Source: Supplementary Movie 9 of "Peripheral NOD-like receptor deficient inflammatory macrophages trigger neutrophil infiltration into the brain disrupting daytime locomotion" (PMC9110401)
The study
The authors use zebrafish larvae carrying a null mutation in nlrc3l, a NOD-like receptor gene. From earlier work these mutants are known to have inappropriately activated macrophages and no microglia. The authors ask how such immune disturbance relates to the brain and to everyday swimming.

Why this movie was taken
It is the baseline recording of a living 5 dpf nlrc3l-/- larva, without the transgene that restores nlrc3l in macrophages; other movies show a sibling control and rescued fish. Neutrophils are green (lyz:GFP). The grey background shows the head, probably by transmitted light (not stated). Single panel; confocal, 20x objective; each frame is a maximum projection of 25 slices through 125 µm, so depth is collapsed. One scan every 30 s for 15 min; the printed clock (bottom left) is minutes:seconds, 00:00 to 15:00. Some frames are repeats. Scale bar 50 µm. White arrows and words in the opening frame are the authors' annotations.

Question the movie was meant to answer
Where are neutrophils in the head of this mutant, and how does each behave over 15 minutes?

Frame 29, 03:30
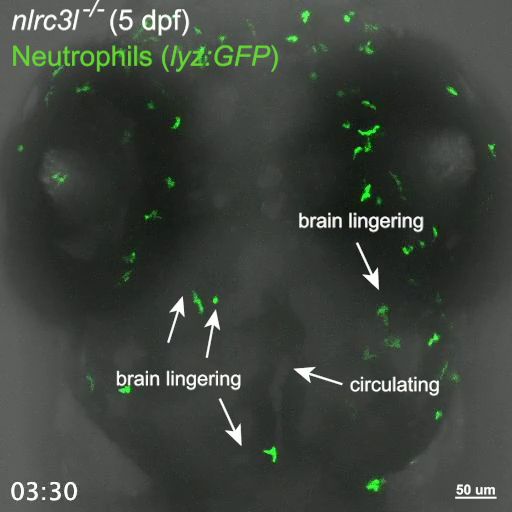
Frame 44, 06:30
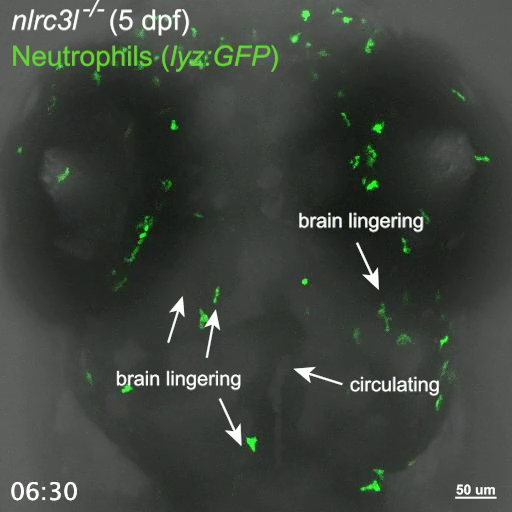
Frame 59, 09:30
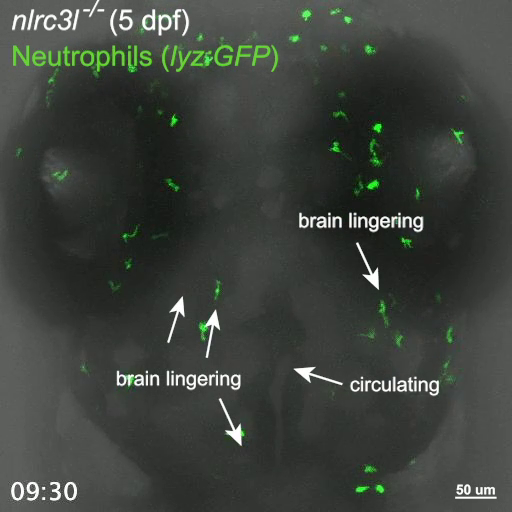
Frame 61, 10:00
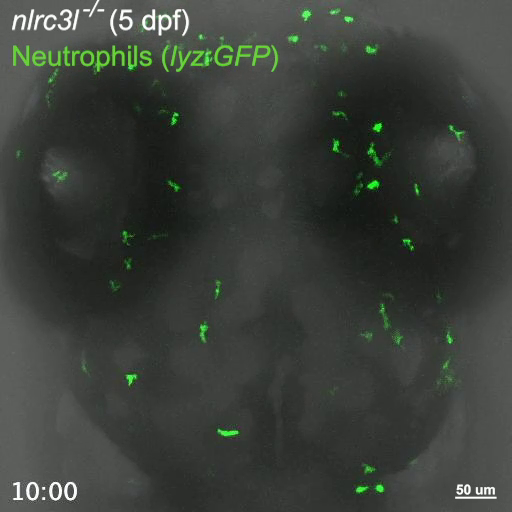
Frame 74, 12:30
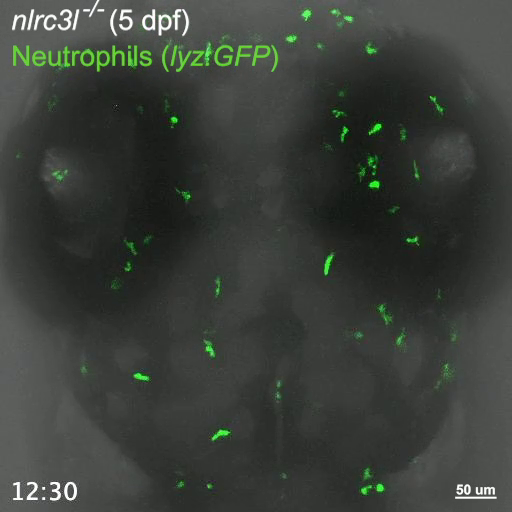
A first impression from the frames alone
Three separate neutrophils draw in toward one patch of the hindbrain region. The notes treat each track alone and read the back-of-head cell as local searching. Taken together, the pair cell crawls backward, the unmarked side cell crawls inward, and the back-of-head cell, after first moving to the midline, crawls outward and forward. By rough measurement against the scale bar, their pairwise separations fall from about 160-250 µm at 00:00 to about 80-95 µm at 15:00, and all three end around one empty area. The other pair cell and the marked cell behind the opposite eye do not take part. Neutrophils elsewhere are known to gather on damage or dying cells, so a weak local source (guess) could be recruiting cells here. With three cells and collapsed depth, chance is a real alternative.

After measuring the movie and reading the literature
Three brain neutrophils drift closer, perhaps by chance
In one inflamed zebrafish larva, three of the eight immune cells that the authors marked as staying in the brain ended about 80-90 µm apart after starting 160-250 µm apart, but they never met, a test for one shared target found none, and wandering inward from the edge of the brain is the likelier cause.

Three tests this claim most needs, cell depth, a death marker and time beyond 15:00, cannot be run from this movie. The one that can, whether the cells head for a shared target, came out negative over the whole movie.

Larvae lacking nlrc3l let neutrophils into the brain, where siblings have none. The first reader noticed three of these cells, usually considered singly, drawing together, and guessed at a weak local source.

The approach is real in projection. Across 31 distinct scans, separations fall from 158, 246 and 202 µm to 78, 84 and 90 µm. Drift is under half a pixel, and labels do not hide the start or end positions. But this is 3 of the 8 cells that the authors arrow as lingering in this larva. The pair partner ends slightly farther from the patch, right-side cells stay where they were, and one arrowed cell appears around a single scan. The trio never meets, ending about 50 µm from its centre.

Whether chance suffices is arguable. Free random turning of each track gives so large a fall 0.4% of the time, but the side and back cells start about 1 and 11 µm inside the authors' brain outline, so they could mainly move inward. Keeping random tracks inside gives 1.2-2.8% over several outline choices, or 2.4% for the best of 20 trios. That remains unusual, for a trio picked after viewing. The shared-target test gives p 0.12-0.18 for the whole and late movie; a 0-7.5 min window gives 0.019, uncorrected and at a different place. The test catches at least 98% of simulated homing with moderate noise, but only 65% or 32% of weaker homing. Tight homing is therefore disfavoured; weak homing is open.

Two other mutant movies give no clean repeat, although their tracks are broken and ages and views differ; in no comparison set did a trio shrink as much. Sibling and rescued larvae have no lingering cells to compare.

The paper counts these cells; I found no convergence in the passages or in Fig. 7 and Supplementary Fig. 10. The nearest known case, zebrafish swarming, follows wounds or infection and forms clusters. Zebrafish neutrophils also move as correlated random walkers over short times.

Inferred: 74% independent wandering inward from the margin, 13% a common cue, 10% shared anatomical guidance. One larva and three cells cannot settle it.

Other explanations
(1) Weak common attractant (dying cells, debris, inflamed vessel): about 13%. For: bounded p about 0.02; mutant lacks microglia and has raised il1b/cxcl8a (paper abstract). Against: target test negative with good power unless homing is weak, 5 of 8 arrowed cells do not join, nothing visible in the patch, no cluster; no death marker imaged. (2) Shared anatomy (vessels, brain surface, ventricle walls) guiding cells along paths that approach: about 10%. For: A's straightness (heading cosine 0.92 or more) and the paper's placing of neutrophils along ventral vasculature. Against: no vessel label to test it. (3) Artefact of drift, repeats or labels: about 2% for the end-to-end change. (4) Swarming by cell-to-cell relay: about 1%; cells stay about 80 µm apart. Across all of these, depth is collapsed over 125 µm, so the true 3D distances may be larger and may not fall equally; not testable here.

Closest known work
Nearest: PMC8298094 (opened), zebrafish neutrophil swarming after tail wound or otic S. aureus. Same: neutrophils moving to one place in a larva. Differs: wound or infection, real clusters round a pioneer lasting up to hours; transient clusters in 14% of larvae. Left as new: only that 3 of 8 brain-lingering cells in one unwounded mutant approached without meeting. PMC7372224 (opened): laser wound gives highly directional movement within 5 min and clusters by 20 min, contrasted with exploratory single-cell motility; no wound or cluster here. PMC3413999 (opened): zebrafish neutrophils show correlated random walk over short times and drift towards wounds; supports the chance model. PMC9110401 (source, opened): the same cells counted as lingering; no joint movement found. PMC9174460 (abstract start only): nlrc3-like deficiency in mycobacterial infection. PMC8647916 (abstract start only): microglia failing to digest apoptotic cells; background to the debris idea.

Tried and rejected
Drift, repeats and splices: too small. Free-rotation null (p 0.004): too generous because two cells start at the brain border. Bounded null: robust to outline scale 0.96-1.08 and edge tolerance 12-25 µm, p 0.012-0.028, which goes against pure chance and is kept. Separation test power 100% at low and moderate heading noise, 69% at higher noise, 0.3% at the highest. Automatic trio scan of the main movie lost C behind the arrow, so it did not recover the focal trio and is only a comparison set, with slow peripheral cells; tracks in Movies 8 and 11 are fragmentary. The two 2 dpf hits share a track ending 8 µm from another, probably an identity swap, and were not counted. Six-cell trio test held one right-side cell fixed. Cannot be run: depth, cell death, macrophages, vessels, anything after 15:00.

